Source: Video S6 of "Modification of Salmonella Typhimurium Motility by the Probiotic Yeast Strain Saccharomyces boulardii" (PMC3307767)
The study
The authors infect human colonic T84 cells with Salmonella Typhimurium, film the bacteria by time-lapse microscopy, track them by hand in 2D, and test whether the yeast affects their speed, path shape and invasion of the cells.

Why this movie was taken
It is one of three matched recordings made after 30 min of infection: bacteria alone, bacteria with yeast (this one), and bacteria with 6.4 µm beads. Here wild-type strain SL1344 (10^7 per dish) and live yeast (10^6 per dish) were added together to sub-confluent, growing T84 cells; the yeast was not pre-incubated overnight. Single panel, phase contrast, 40× objective, no fluorescent marker. Yeast occur as single cells or budding groups; the bacteria are much smaller. Only bacteria in the focal plane were tracked. Scale bar 10 µm. No clock is printed; the methods give a frame interval below 0.1 s, but the exact value for this file is not stated.

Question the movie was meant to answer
How do the bacteria move, in speed and in path shape, when yeast is present in the dish?

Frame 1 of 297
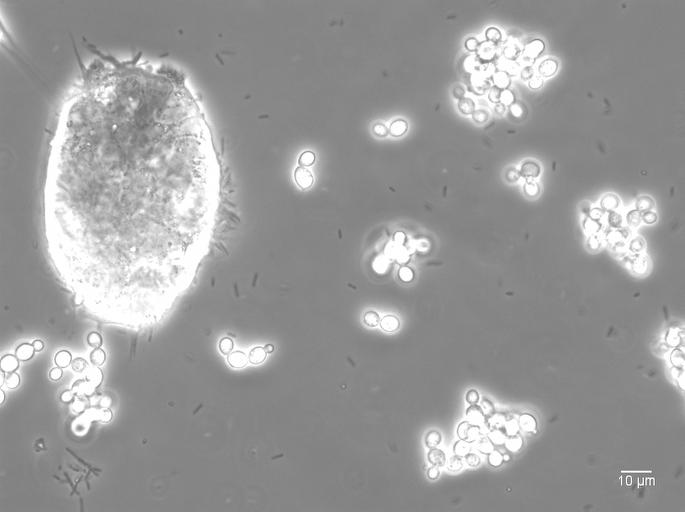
Three partners share this dish: human colonic T84 cells, the Salmonella that invade them, and the probiotic yeast. Salmonella swims by rotating a bundle of flagella, alternating runs with reorienting tumbles. In other work, swimmers close to a surface are trapped there by physical forces, follow curved paths, scan for host cells and stop at obstacles such as rounded cells before docking through the SPI-1 type III secretion system [PMC3406100]. Yeast could interfere by acting as obstacles, by binding bacteria through mannose-rich walls, as shown for this pair of organisms [PMC2811747], or by releasing something that alters swimming. The bead recording helps separate simple obstruction from effects specific to yeast.

About 30 min into infection, the epithelium appears as one thick, phase-bright body roughly 55 by 90 µm, probably a small T84 island rather than a single cell. Rods already cluster on its margin, densest along one flank, consistent with adhesion, though entry cannot be seen. The tapering projections at one end reach about 15 µm, too long for single rods, so they are probably T84 processes with a few rods among them. The yeast form budding pairs and clumps of up to some tens of cells, leaving wide open lanes. Rods are scattered singly through these lanes, some blurred because they lie off the focal plane, and only a few touch yeast, so most are not captured. A tangle of rods near one yeast clump may be bacterial aggregation. One frame cannot show which rods are swimming.

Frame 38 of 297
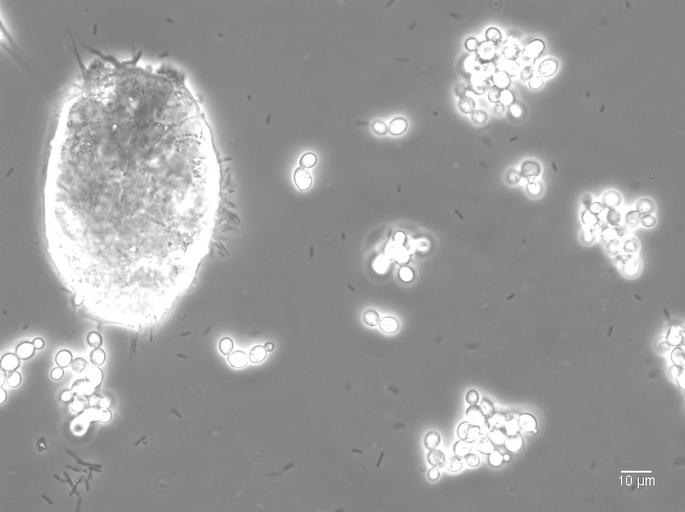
The bacteria behave as a mixed population: some make flagella-driven runs while others are held. About twenty runs longer than 10 µm cross the field. One slightly defocused rod crosses the lane toward the wedge-shaped yeast clump on a nearly straight path, covering about 15 µm every six frames. With a frame interval below 0.1 s, that means at least 25 µm/s, as expected for a *Salmonella* run and too fast for diffusion. It is lost near the clump, so capture is not shown. Several sharp rods in the same lane stay within a micrometre or two while swinging through large angles, probably tethered to the dish by a pole or flagellum, though weak motility or Brownian motion could look similar. Many lie clear of any yeast, so yeast contact is not what holds them. Another rod wanders about 10 µm, turning as it goes.

A new bacterium settles on the T84 flank. A long rod, nearly 6 µm and perhaps two cells before separation, slides along the margin, lodges among the attached rods, then swings out and ends standing pole-first on the cell. This looks like a stop or docking; neither secretion nor entry is visible. The rods already there stay, as does most of the tangle.

Most yeast barely move, but the wedge-shaped clump turns about 10°, mostly in the first dozen frames, carrying its narrow end 3-4 µm.

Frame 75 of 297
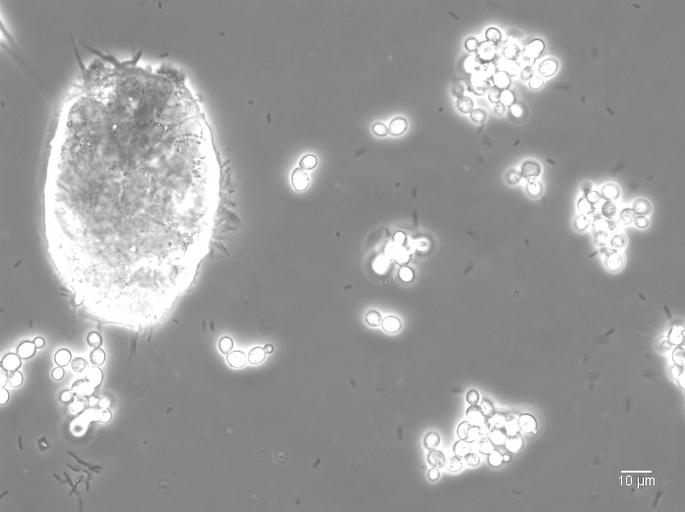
The swimmers keep running at full speed past yeast and past stationary neighbours. One sharp rod, probably the same cell throughout, covers about 13-14 µm in each of two successive six-frame steps (at least 20 µm/s), bending gently as it passes within a few micrometres of a stationary rod. It lies along its direction of travel, as a cell pushed by a rear flagellar bundle should. A blurred rod above the focal plane, or below it, makes a similar run. The slow population persists: rods swing in place, and one ends nearly end-on, so these cells also tilt out of the plane.

The wedge-shaped yeast clump keeps turning in the same sense, by roughly another 13°, while its neighbours hardly move. That is more than Brownian rotation should give a clump this size in under 4 s. Pushing by attached bacteria or local flow are possible causes. Near the end of the interval a rod emerges from the bright halo on the clump's flank, so bacteria can indeed be hidden there; it backs out after the turning was already under way, and no push is seen. The T84-bound rods, including the newly docked one, and the tangle stay put.

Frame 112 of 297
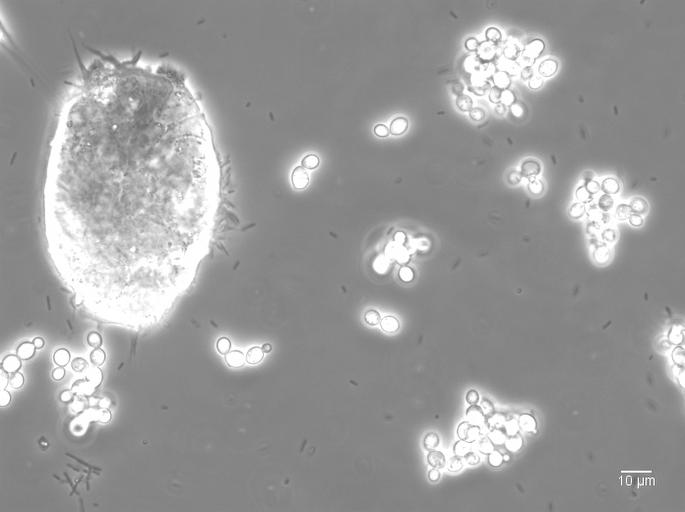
The wedge-shaped yeast clump behaves as a loosely held body. It swings roughly another 10°, carrying its narrow end about 5 µm, mostly in the middle of the interval, then nearly stops turning, while its broad end shifts about 4 µm and its centre about 3 µm. It therefore is not turning on one fixed pivot. The nearby three-cell group barely moves, which argues against strong shared flow unless that group is better attached. The rod that came out of the clump's flank wanders about 10 µm away, reorienting as it goes, yet the clump then turns faster, so that rod was not needed to drive it. Other bacteria beneath the clump or in its bright halo would be hidden, so the cause remains open.

The bacteria still divide into runners and held cells. One rod, probably the same cell, leaves the lane beside this clump on a nearly straight run of about 13 µm per six frames, again above 20 µm/s. The rod beside the three-cell yeast group swings some 40° but stays within 1-2 µm, as a tethered cell would. Rods on the T84 margin remain attached, with no visible change in the epithelium.

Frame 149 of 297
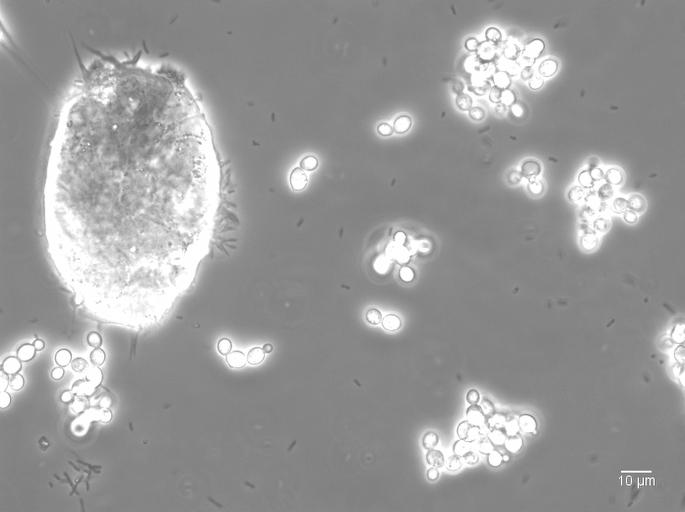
Fast swimming continues, and several runners now meet surfaces. One sharp rod crosses about 90 µm of open lane from the large yeast clump to the cluster below the T84 island, at about 17 µm per six frames (more than 28 µm/s). Three rods reach that yeast cluster almost together. A few frames later one is swimming away along its edge; the others are lost in the halo, so capture is not shown. On the lower T84 flank two rods swim in, one early and one late, and stay with one end toward the cell, fanning out beside those already attached. This is at least stopping on the host; docking or entry cannot be told apart.

The wedge-shaped yeast clump turns again after its pause, by about 14°, in two bursts with another stall between. Its narrow end moves 6-7 µm and its centre nearly 4 µm. The side lobe away from the three-cell group shifts only about 2 µm, so weak, slipping adhesion there is possible. Other yeast hardly move, weakening a field-wide current as the cause.

Held rods persist: the one beside the three-cell group tilts by some 40° without leaving, and another stays nearly end-on. The tangle's base stays put, but the outer part of its longest rod chain tilts out of focus or detaches.

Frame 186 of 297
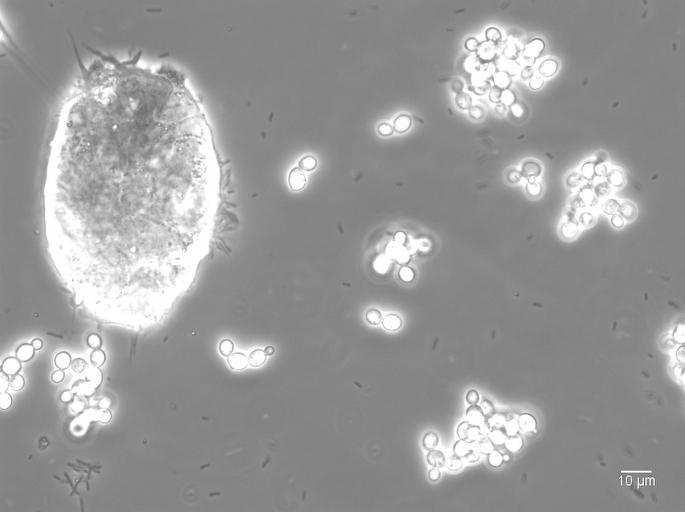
The wedge-shaped yeast clump is now turning as a whole, nearly freely. It rotates about another 20° in under 4 s, more than in earlier intervals, without an obvious pause. The narrow end swings about 8 µm, while the broad end moves about 3 µm. The side lobe I proposed as a weak pivot also shifts about 4 µm, so firm adhesion there now looks unlikely. Neighbouring yeast only jitter, so a torque local to this clump fits better than a general current. Bacteria attached to or beneath it could supply that torque. Small dark bodies on its flank turn with it and might be rods, but no flagellar pushing can be seen.

Runners still cross the lanes: one slightly blurred rod threads between yeast groups for nearly 80 µm on a gently bent path at about 12-13 µm per six frames, above 20 µm/s. The slow bacteria differ among themselves. The rod that earlier left the clump's flank drifts about 8 µm while reorienting repeatedly, suggesting weak swimming or free Brownian motion rather than tethering. Its neighbour stays put and tips end-on, consistent with tethering.

Attachment to T84 is not always lasting: one of the rods fanned out on the lower flank bends off the cell and swims away along the margin, while the others remain. The base of the tangle stays in place.

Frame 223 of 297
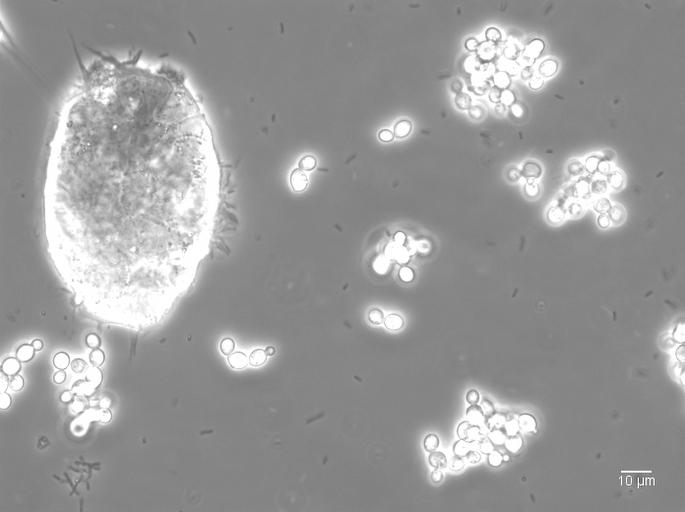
The wedge-shaped yeast clump goes on rotating as a unit, another 18° or so in under 4 s. Its narrow end swings about 7 µm toward the three-cell group, mostly in the first half, slows, then picks up a little. The side lobe also moves about 4 µm, again arguing against firm adhesion there. Brownian rotation of a clump this size should be only a degree or two. By rough estimate, the thrust of one or a few swimming bacteria at its edge could supply the torque. The dark flank bodies still travel with it and remain candidates, but local flow is not excluded; a distant budding pair shifts only about 2 µm, late on.

Fast swimming is unchanged. One blurred rod covers about 13 µm every six frames (above 20 µm/s) for nearly the whole interval on a smoothly curved path that heads for the wedge clump's narrow end; a second crosses a lower lane at about 17 µm per six frames. Two neighbouring open-lane rods almost exchange postures: the end-on one lies down, still at the same spot as a tethered cell would, while the flat one that had been drifting tips up and defocuses, so tethering is less likely for it. T84-bound rods stay attached; the tangle's loose outer rods shift while its base holds.

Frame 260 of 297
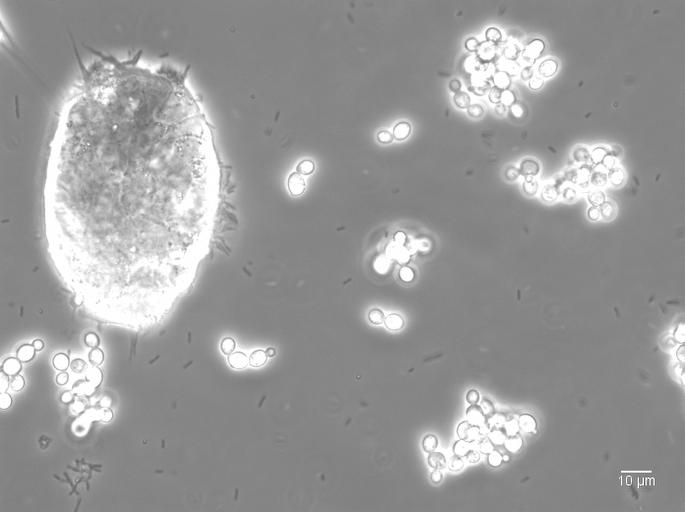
The wedge-shaped yeast clump rotates about another 16° as a rigid group, in the same sense as before. Its narrow end travels 7-8 µm and its side lobe about 4 µm, keeping the same angle to each other. The turn slows to about half its pace before mid-interval, then recovers, so the torque or the drag varies within a second or so. Brief sticking to the dish or a change in thrust from attached bacteria could do this; neither is visible. The narrow end now reaches the three-cell yeast group. Their halos merge, so contact is possible but unproven, and that group moves less than about 1 µm. A distant budding pair shifts 1-2 µm in a different direction, further weakening a shared current.

Runners pass freely: the swimmer that was heading for this clump enters the narrowing gap beside the three-cell group without stopping, and a sharp rod runs nearly straight for about 100 µm between yeast and the T84 island at roughly 15 µm per six frames (at least 25 µm/s). One open-lane rod stays put and swings within the plane, again fitting tethering. Its end-on neighbour leaves the focal plane: its diffraction rings widen steadily and shift some 5-6 µm, so it is drifting away from the dish rather than merely tilting. A long, slow rod drifts in and reaches the T84 corner with one pole. The other T84-bound rods and the base of the tangle stay in place.

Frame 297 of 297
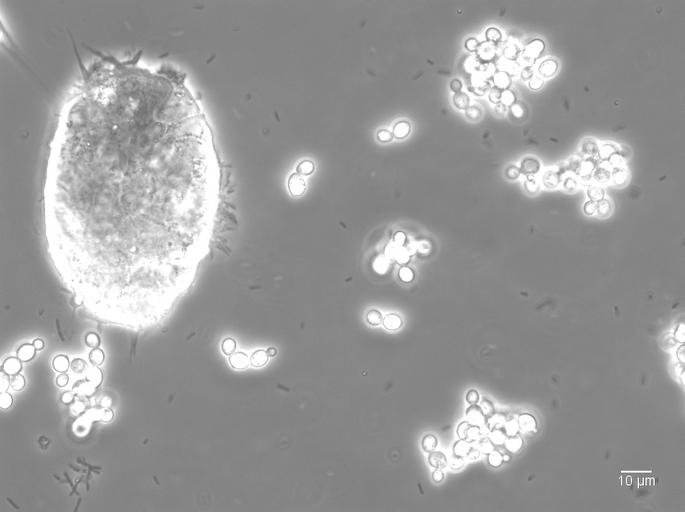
The wedge-shaped yeast clump is losing its spin as it closes on the three-cell yeast group. It turns roughly another 11-12° as a rigid body; its narrow end travels about 5 µm, mostly in the first half, then only creeps, and its side lobe slows with it. The narrow end now lies against that group, which shifts no more than about 1 µm. Contact or yeast-yeast adhesion therefore probably brakes the turn, although the clump has also paused without a neighbour. What drove a total rotation near 115°, always in one sense, remains unresolved: hidden attached bacteria are plausible, but never seen pushing.

Runs continue to the end: one rod crosses from the tangle past a yeast group at about 17 µm per six frames, above 28 µm/s, and a blurred one does the same elsewhere. A long, defocused rod or pair of cells moves along its own axis through the open lane at only about 3 µm per six frames, so intermediate speeds exist too. The held *Salmonella* persist: one open-lane rod swings some 60-70° while shifting only about 2 µm, again fitting tethering. Most T84-bound rods and the base of the tangle stay attached, and a runner touches the T84 end and moves off.

Overall, the movie shows fast runs from start to end alongside held bacteria, many of them clear of yeast. Whether yeast alters speed or path shape requires the matched recordings.

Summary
Flagellated *Salmonella* search the dish by swimming and stop on surfaces they meet, while the yeast cannot swim. At under 0.1 s per frame, all 297 frames last less than 30 s, too short to follow yeast budding or most of an invasion. Two main bacterial behaviours coexisted throughout. Runners crossed open lanes in every interval, typically at about 2 µm per frame (above 20 µm/s) and up to nearly 3. Held rods swung or tipped in place, probably tethered to the dish; a few others drifted or swam slowly. Most rods on the T84 margin were attached at frame 1 and stayed, but the margin exchanged bacteria: one docked pole-first by frame 38, two joined the lower flank between 112 and 149, one left about frame 165, and another reached a corner near 258. Entry was not visible.

Most yeast only jittered. One wedge-shaped clump turned as a rigid body, always in one sense: about 10-14° per interval with pauses to frame 149, 16-20° from 149 to 260, then slowing against a three-cell yeast group by 297. It turned about 114° in all, and its centre drifted about 20 µm.

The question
The movie answers for this dish. With yeast present, many bacteria ran fast on nearly straight or smoothly curved paths from start to end, passing yeast without visible slowing, and runs late in the movie were no slower than early ones. Most bends turned the same way, as expected of swimming close to a surface; the typical bend corresponds to a circle of roughly 100 µm radius. Others rocked in place or wandered. Speeds are minima along the 2D path, because the frame interval is only bounded and swimmers leave focus.

In the matched recordings, runs measured the same way were just as straight over 20 frames and bent mostly the same way. Median run speed was about 2.0 µm per frame with yeast, 1.7 for bacteria alone and 1.9 with beads. This gives no sign of slowing of the runners by yeast, but it is one recording each, the frame intervals may differ, and only running cells were counted. An effect on the whole population would need replicate dishes and all cells tracked.

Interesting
1. The clump's rotation and drift exceed what Brownian motion should give, while neighbouring yeast barely move; in the bead recording, single beads moved at most about 4 µm and touching pairs mostly rocked by a few degrees. Attached *Salmonella* could be propelling it, which would mean bound bacteria keep their motors running. A rod did emerge from its flank around frame 70, so bacteria can hide there, but turning continued after it left. The motion is certain; the cause is not, and local flow remains possible. Test with fluorescent bacteria, non-motile (*motA*) mutants and mannose, with tracer beads to report flow.

2. Many held bacteria lie clear of any yeast, so the dish itself may tether them and lower the apparent mean speed. Confinement is clear; tethering is probable, though at least one slow rod later drifted out of focus. Label flagella, compare coated dishes, and analyse held and running cells separately.

3. T84-bound rods are densest on one flank, where newcomers also settled and one left within seconds. Transient stops before firm docking are known from other host cells [PMC3406100]. Several arrivals were long rods, perhaps doublets, which in other work swim straighter and bind cells well [PMC9325389]; that link is a guess here. The tangle near a yeast clump could be aggregation. Film from inoculation, using SPI-1 and fimbrial mutants, and score stops by cell length.

